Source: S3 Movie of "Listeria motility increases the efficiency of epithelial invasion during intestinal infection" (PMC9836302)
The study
The authors use two-photon imaging of mouse and human intestine, together with computer simulations, to study how the food-borne bacterium Listeria monocytogenes (Lm) behaves at the gut lining early in infection.

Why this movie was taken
It checks bacteria after natural passage through the gut. C57BL/6 mice were given 2x10^8 GFP-expressing Lm (strain EGD, grown at room temperature) by gavage, killed 1–1.5 h later, and the ileum was opened and imaged by two-photon microscopy from the luminal side. EGD binds mouse E-cadherin poorly, so behaviour can be judged largely without attachment to the epithelium. Green is Lm-GFP; what the other colours report is not stated. Thin coloured lines may be time-encoded tracks drawn by software. Two rows, probably two regions; left is the overview, right the boxed area enlarged. 'vil' marks villi. Recorded at 100 ms per frame; the clock starts at 0.000 s, but its last reading is unclear. Scale bar 50 µm.

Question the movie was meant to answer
Are bacteria seen in the ileum at this time after oral infection, and what, if anything, do they do there?

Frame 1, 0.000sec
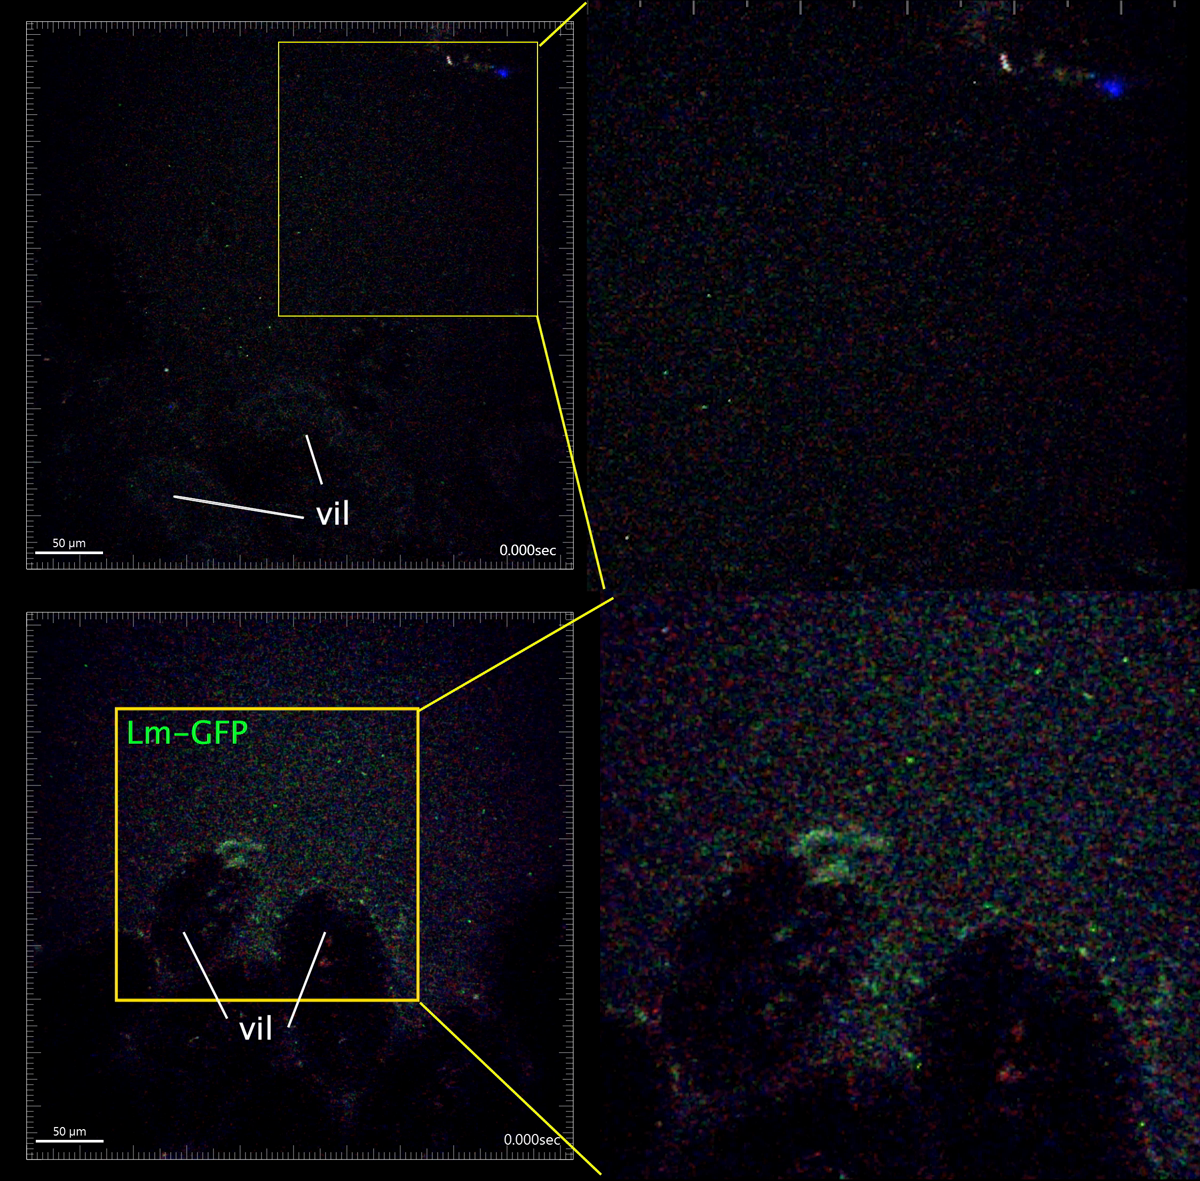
Swallowed *Listeria* that survive the stomach reach the ileal lumen, where mucus and fluid lie over finger-like villi covered by absorptive epithelium. *Listeria* is peritrichously flagellated. From other work, it makes flagella at room temperature and represses many strains' flagellin genes near 37 °C, so these bacteria probably entered the mouse motile and may still carry working flagella 1–1.5 h later. Because EGD's internalin A binds mouse E-cadherin poorly, firm docking on enterocytes should contribute little. The experiment therefore asks whether bacteria that made the natural passage have arrived, and whether they swim, drift with luminal fluid or sit trapped in mucus.

At time zero, the villi in the second region stand as dark, largely unlabelled bodies against a lumen with diffuse signal, which also fills the cleft between them. A few compact GFP-bright spots, probably single bacteria, lie in the lumen and near the villus surfaces, sparse enough to suggest low density. The first region has faint villi and only a few candidates, some barely above detector noise. The broad patch at one villus tip is too large for a single bacterium and may be mucus, shed cells or autofluorescent food. One frame cannot show motility or attachment; displacement between 100 ms frames must decide.

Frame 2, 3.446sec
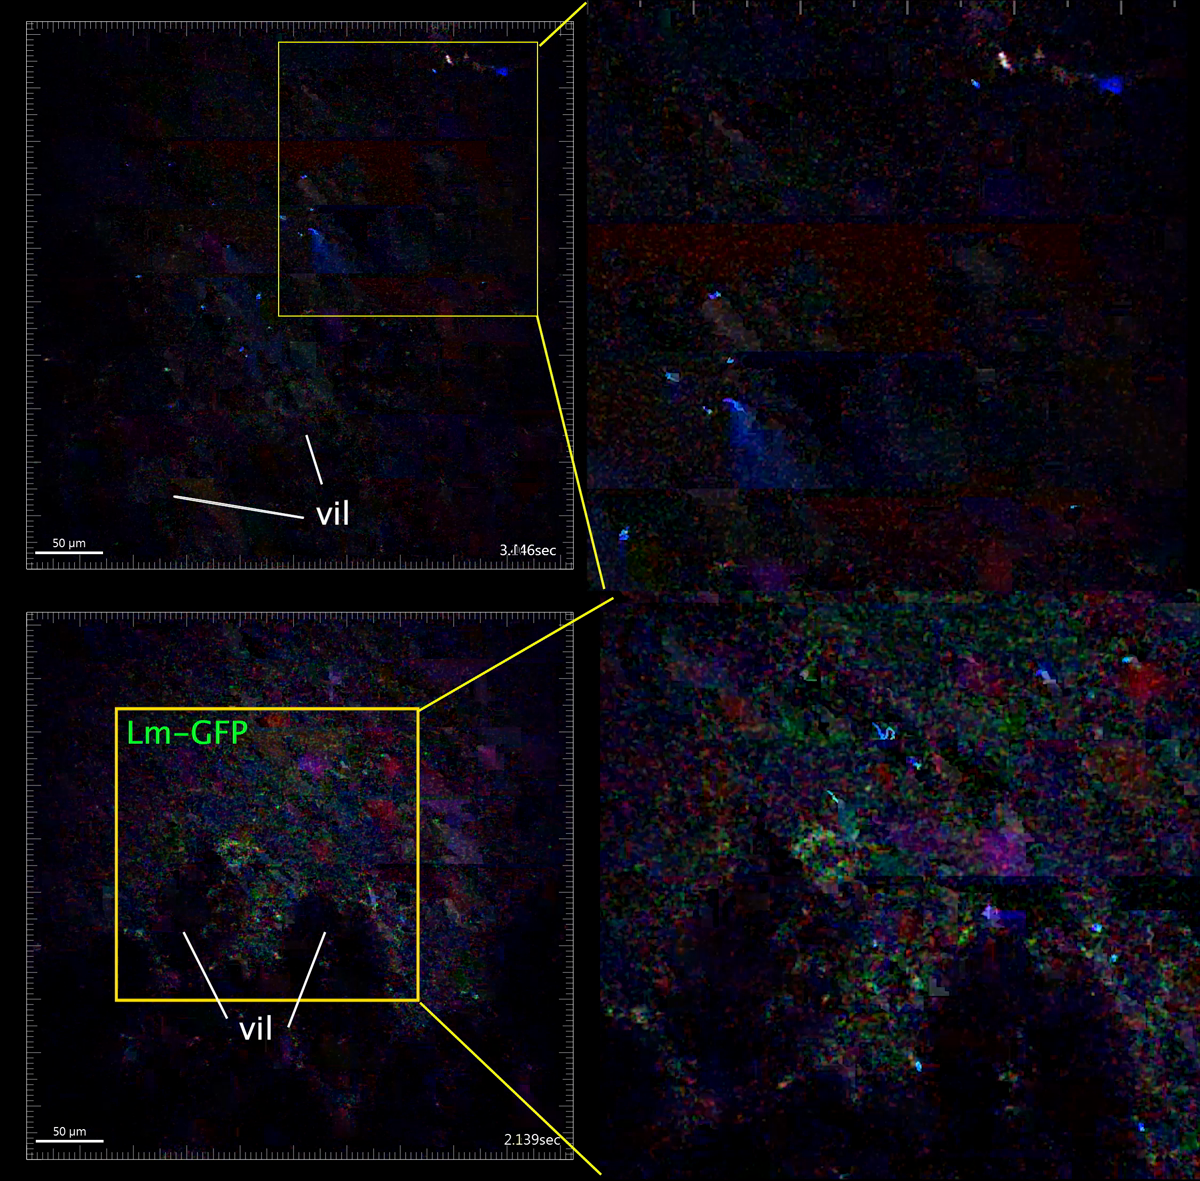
Nothing here yet shows *Listeria* moving, because this frame mixes several moments. At 100 ms per frame it should follow the first by 0.1 s, yet the two regions read 3.446 and 2.139 s, the upper digits overlap, and coloured blocks of video compression cover the lumen. Distances in it therefore cannot be turned into speeds, and the blocks are not spreading signal.

What it does offer is a hint of where bacteria may be. In the second region, fragments of software-drawn paths lie within a few micrometres of several GFP spots seen at time zero, including one in the cleft between villi, so those spots are probably real objects. One fragment in the lumen folds back within roughly 10 µm, and a straighter one lies near the left villus tip. A swimming cell, a cell snagged in mucus or falsely linked noise could each leave such marks. In the first region, small path fragments well away from the villi support some faint candidates as bacteria. The villi keep their places, and no docking is evident.

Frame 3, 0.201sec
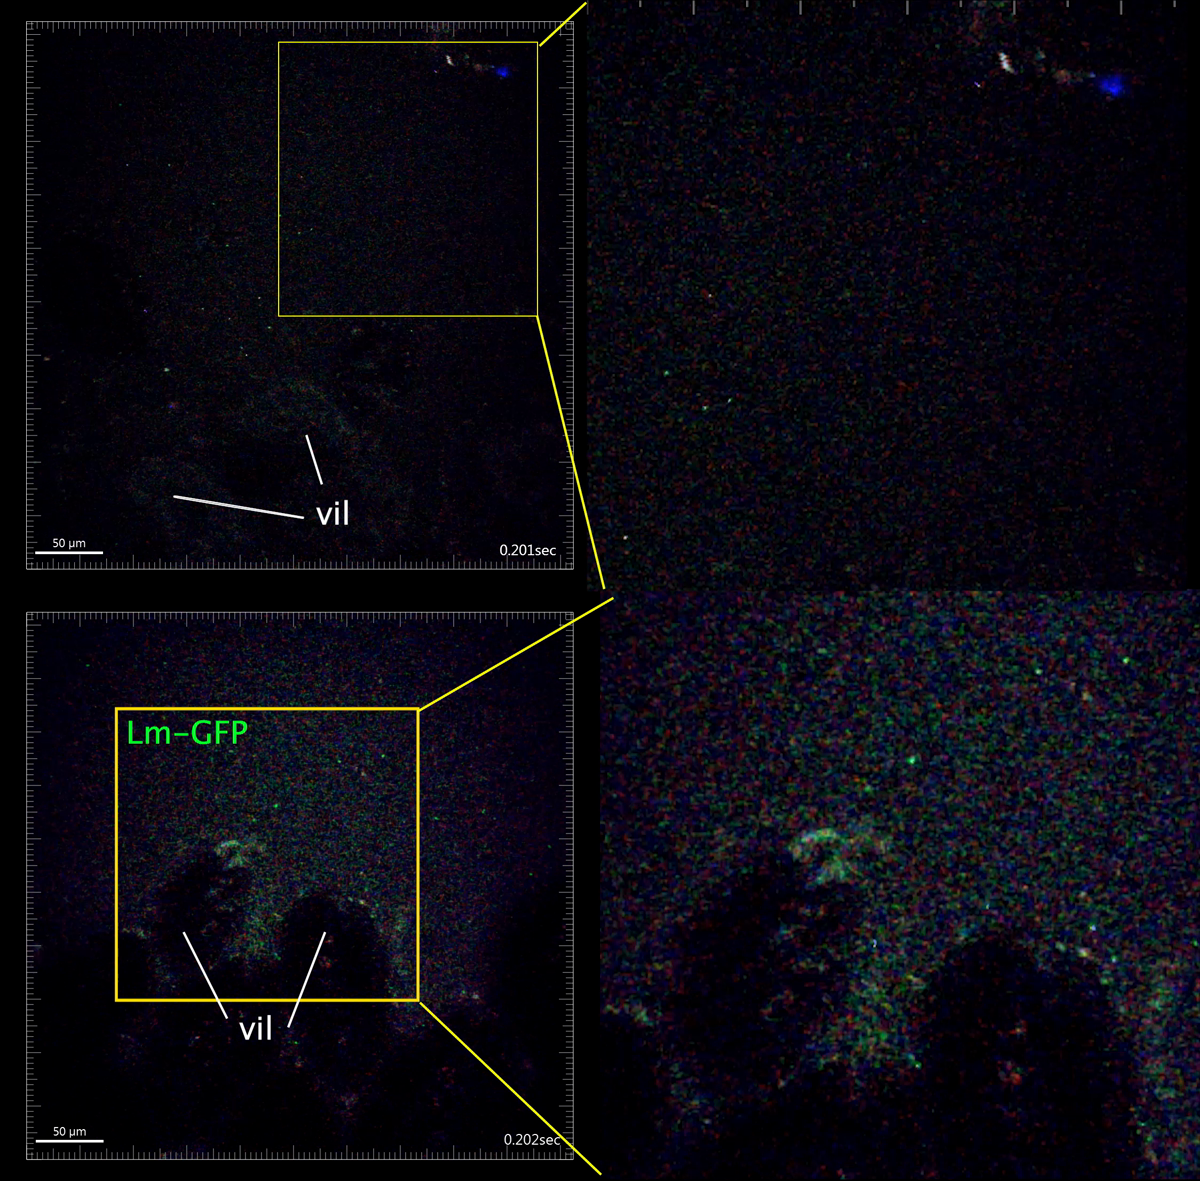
*Listeria* barely move in the first 0.2 s, as expected of cells that are held, not swimming or only diffusing. In the second region, the compact GFP spots in the open lumen stay within about a micrometre of their positions at time zero, and those in the cleft and beside the right villus are still there. Such a short interval allows only a micrometre or less of Brownian motion, while a bacterium swimming at around 10 µm/s would already have gone about 2 µm, so none of the clearest spots is an obvious swimmer.

The clock runs on from 0.000 s, so nothing has been reset: the mixed frame before this one was simply out of sequence, and the absence of its paths does not mean that bacteria have left. In the first region, faint luminal dots persist from the first frame, which makes detector noise less likely for them, although some are too weak to be called GFP-positive with confidence. The villi have not moved, and the broad villus-tip patch remains unidentified.

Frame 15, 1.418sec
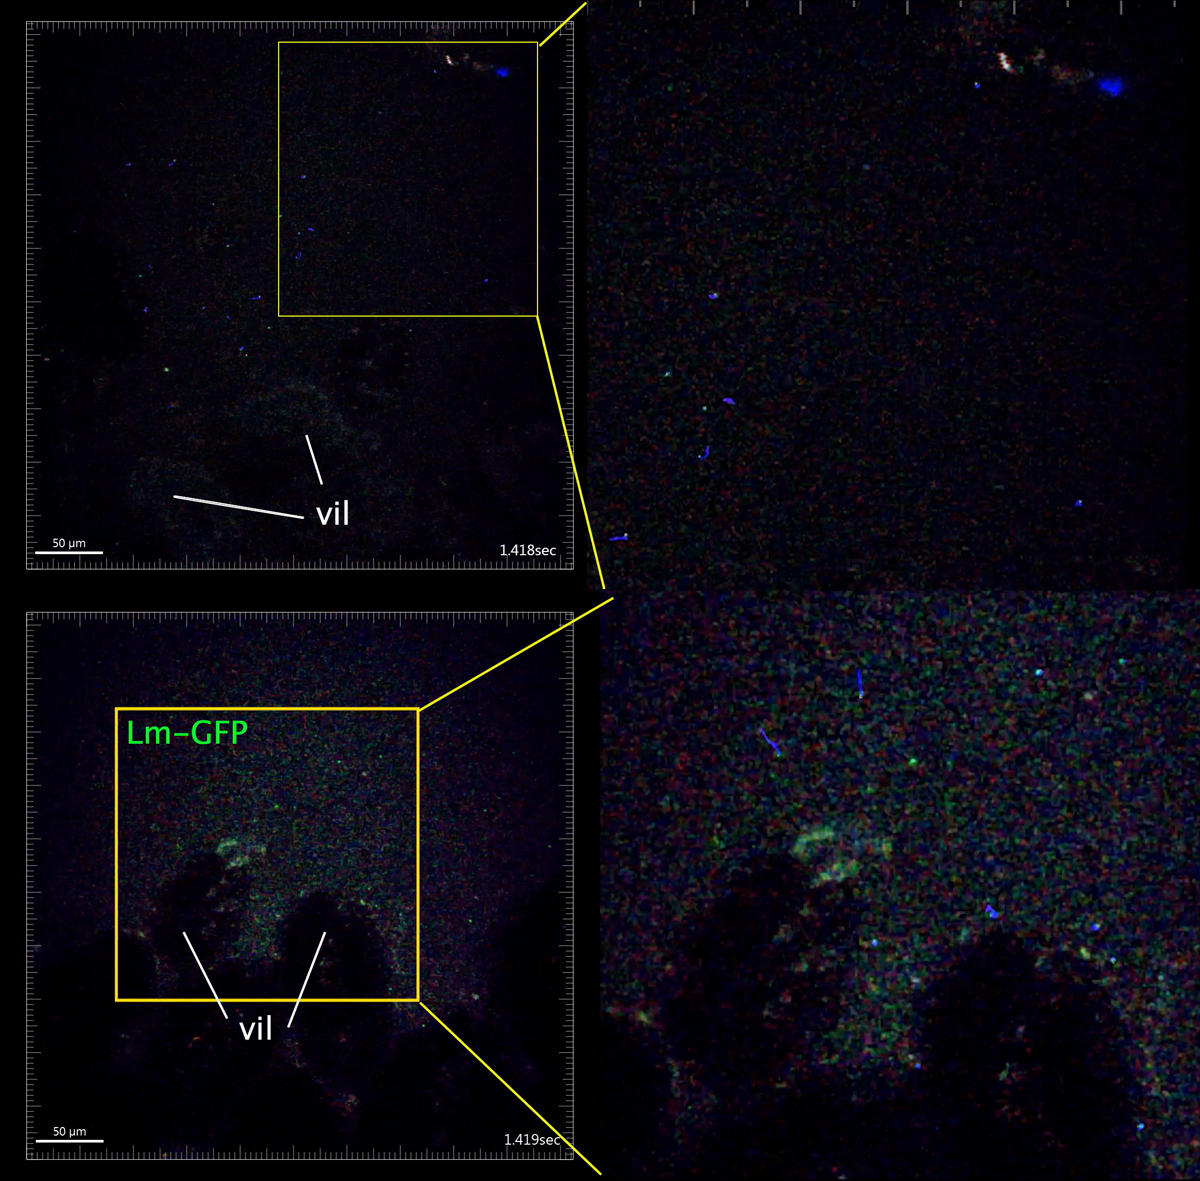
Two behaviours now separate more clearly among the *Listeria* in the second region: most stay where they are, while two candidates in the lumen seem to make runs. The GFP spots in the open lumen, in the cleft and beside the right villus hold position to within a few micrometres, and one at the right villus tip jitters locally. Away from them, a nearly straight path appears in the lumen beyond the left villus tip at about 0.7 s, measures about 7 µm by 0.8 s and keeps growing to about 12 µm. A second appears further into the lumen at about 1.1 s, is already about 8–9 µm long and points another way.

Diffusion should move a bacterium only about a micrometre in that time, and flow would carry its neighbours too, so flagellar swimming is plausible, although linked noise could still mimic such short paths. Their late start suggests that these cells entered the focal plane after the recording began. In the first region, paths span only a few micrometres. No bacterium visibly docks.

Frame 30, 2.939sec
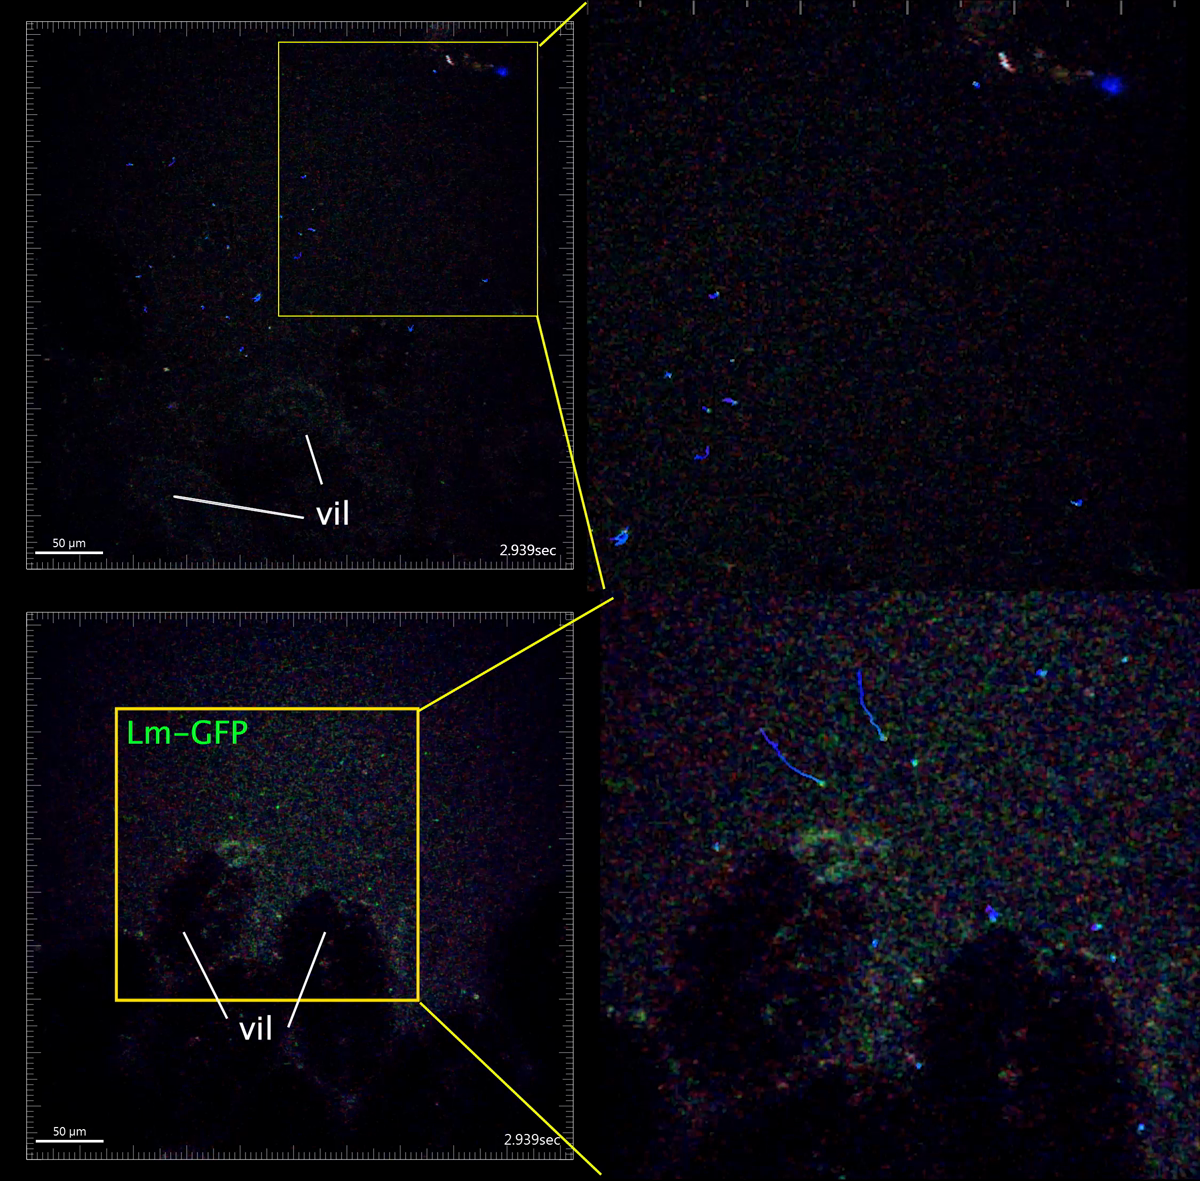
Two *Listeria* are almost certainly swimming through the lumen of the second region. A GFP spot leads each path and advances steadily from frame to frame, so linked noise is no longer a good explanation. Each cell covers roughly 18 µm in 1.5 s, about 12 µm/s, along smooth, gently curving tracks now about 25–30 µm long. That persistence far exceeds diffusion and fits flagellar propulsion, suggesting that at least some bacteria kept working flagella through gastric passage and an hour or more at body temperature.

Their similar speeds and partly shared heading leave local flow possible, but a bacterium about 15 µm from one swimmer barely moves. Flow would explain this only if that cell were anchored, perhaps in mucus. Bacteria beside the right villus and throughout the first region also only jitter within a few micrometres. Neither swimmer has reached the epithelium, so they show motility in the lumen, not docking.

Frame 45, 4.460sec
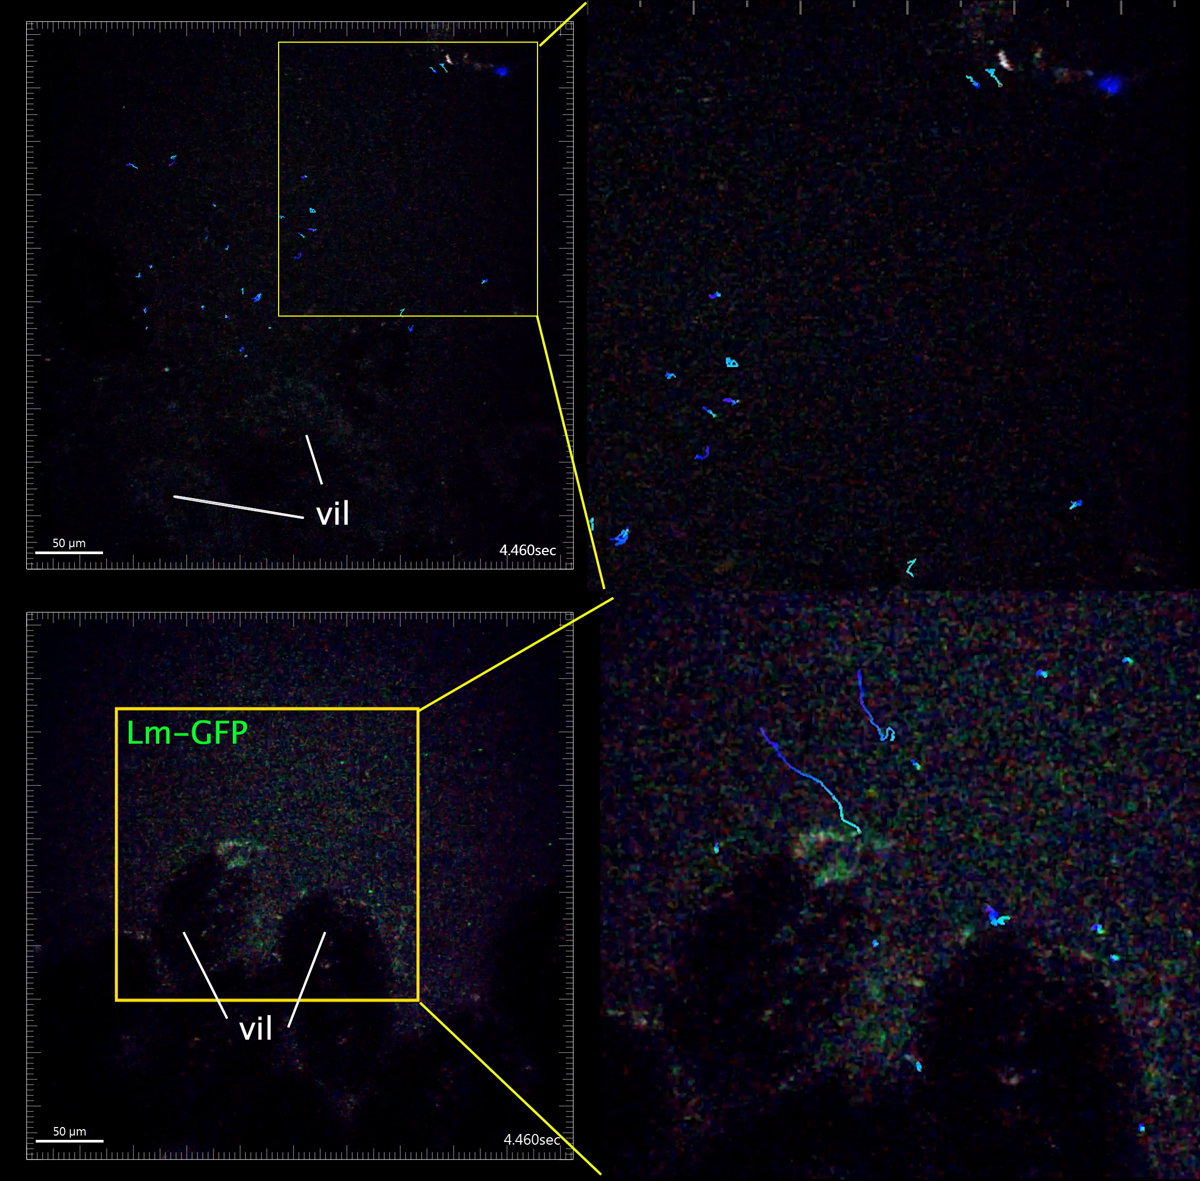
The two swimming *Listeria* in the second region now part ways, which makes shared luminal flow an unlikely explanation and strengthens the case for flagellar motility. One turns sharply by 3.2 s and folds its path within about 5 µm until roughly 3.6 s, after which the path stops growing. A tumble or mucus snag could produce that turn; the later halt may instead mean it left focus, since no clear GFP spot remains at the end.

The other keeps heading toward the left villus, advancing about 11 µm in the first second, then another 11–12 µm by 4.26 s. That faster final leg ends at the broad villus-tip patch, where the software could have linked to patch signal. If real, the swimmer has reached the patch's edge, perhaps mucus, but a 0.2 s pause does not show docking.

Elsewhere bacteria still jitter locally; one candidate at the right villus tip shifts about 5 µm, and new first-region paths are similarly short.

